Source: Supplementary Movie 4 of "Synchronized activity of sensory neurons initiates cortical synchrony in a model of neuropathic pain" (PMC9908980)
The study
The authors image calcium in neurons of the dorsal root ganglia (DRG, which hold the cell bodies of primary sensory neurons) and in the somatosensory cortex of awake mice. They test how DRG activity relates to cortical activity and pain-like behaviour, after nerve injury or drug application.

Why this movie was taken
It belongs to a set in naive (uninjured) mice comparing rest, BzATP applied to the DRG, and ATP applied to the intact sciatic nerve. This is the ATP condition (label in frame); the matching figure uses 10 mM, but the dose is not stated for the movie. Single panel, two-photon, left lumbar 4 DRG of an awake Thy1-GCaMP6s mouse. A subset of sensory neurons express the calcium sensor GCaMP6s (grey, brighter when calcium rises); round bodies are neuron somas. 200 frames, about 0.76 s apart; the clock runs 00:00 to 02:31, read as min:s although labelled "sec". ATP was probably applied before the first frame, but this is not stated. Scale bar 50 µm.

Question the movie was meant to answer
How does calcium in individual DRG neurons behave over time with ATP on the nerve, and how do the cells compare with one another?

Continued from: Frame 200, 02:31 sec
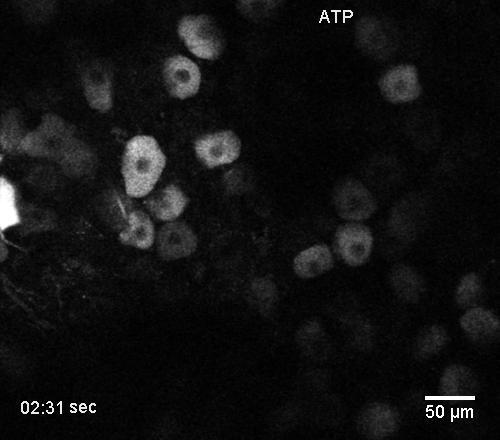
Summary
DRG sensory neurons receive essentially no synapses on their somas, so a soma's GCaMP6s signal rises mainly when spikes from its axon open voltage-gated calcium channels. This ganglion was mostly quiet, with three brief shared volleys at about 00:09–00:15, 01:08–01:13 and 01:47–01:53. In each, more than ten scattered neurons rose within about two seconds, while the large bright neuron and the dim neuron pressed against the strong responder hardly changed. The oval neuron's partner, the soma above the saturated edge cell and the lower-edge neuron rose early. The strong responder of the right-hand group rose faintly with the partner and steeply about a second later; the large soma beside it came last. Most fell by about half per second, as pumps and mitochondria probably cleared calcium; the lower-edge neuron recovered more slowly. The oval neuron rose by half or more each time.

Between volleys, the oval neuron's partner fired alone at 00:49–00:51, 01:54–01:57 and 02:28. A small cell burst alone at about 00:01, 00:17, 01:03, 01:24 and 02:19, and just before the third volley at 01:48. From 01:51 one upper-right neuron nearly doubled and stayed bright.

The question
This movie answers it well for time course. Calcium in individual neurons is intermittent, partly synchronous, and differs between cells. At rest (00:00, 02:31) the strong responder and the oval neuron's partner are faint; at 00:12 and 01:09 the strong responder is bright, and at 01:09 and 01:49 the partner is. Brightness alone does not identify active cells, and the saturated edge cell cannot be judged.

Whether ATP caused the volleys is only partly answered. A recording of equal length in the same field, labelled as before treatment, shows no shared volley, while the small cell bursts about as often, so its firing does not need ATP. In the BzATP recording a few cells burst repeatedly but separately. The volleys thus distinguish the ATP condition, in line with the authors' caption of synchronous activation. Tissue shifts of 2 to 6 µm accompanied them, however, and the resting tissue hardly moved. Similar shifts of up to 4 µm under BzATP brought no shared volley, so refocusing alone is a poor explanation, but movement-driven afferents, or movement provoked by ATP, remain possible.

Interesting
First, much the same cells join each volley, with small differences: one left-edge soma fires only in the second, and the lower-edge neuron leads the third. Shared ATP excitation of nerve axons, or afferents following one movement, could do this. Filming the limb, or repeating ATP under anaesthesia while imaging faster, would test it.

Second, the large soma beside the strong responder rises about 2.3 s after that cell's first faint rise, all three times, while another touching neuron stays dim. Separate axonal inputs are likelier than coupling through satellite glia; confidence in coupling is low. Gap-junction block, or stimulating one cell while imaging the other, would distinguish them.

Third, the oval neuron's partner joins all three volleys and also fires alone three times, twice in nearly still tissue, yet is silent in the resting recording and active under BzATP. It may be purine-sensitive or unusually excitable. Local P2X blockade on the nerve and later marker staining of this cell could test that.

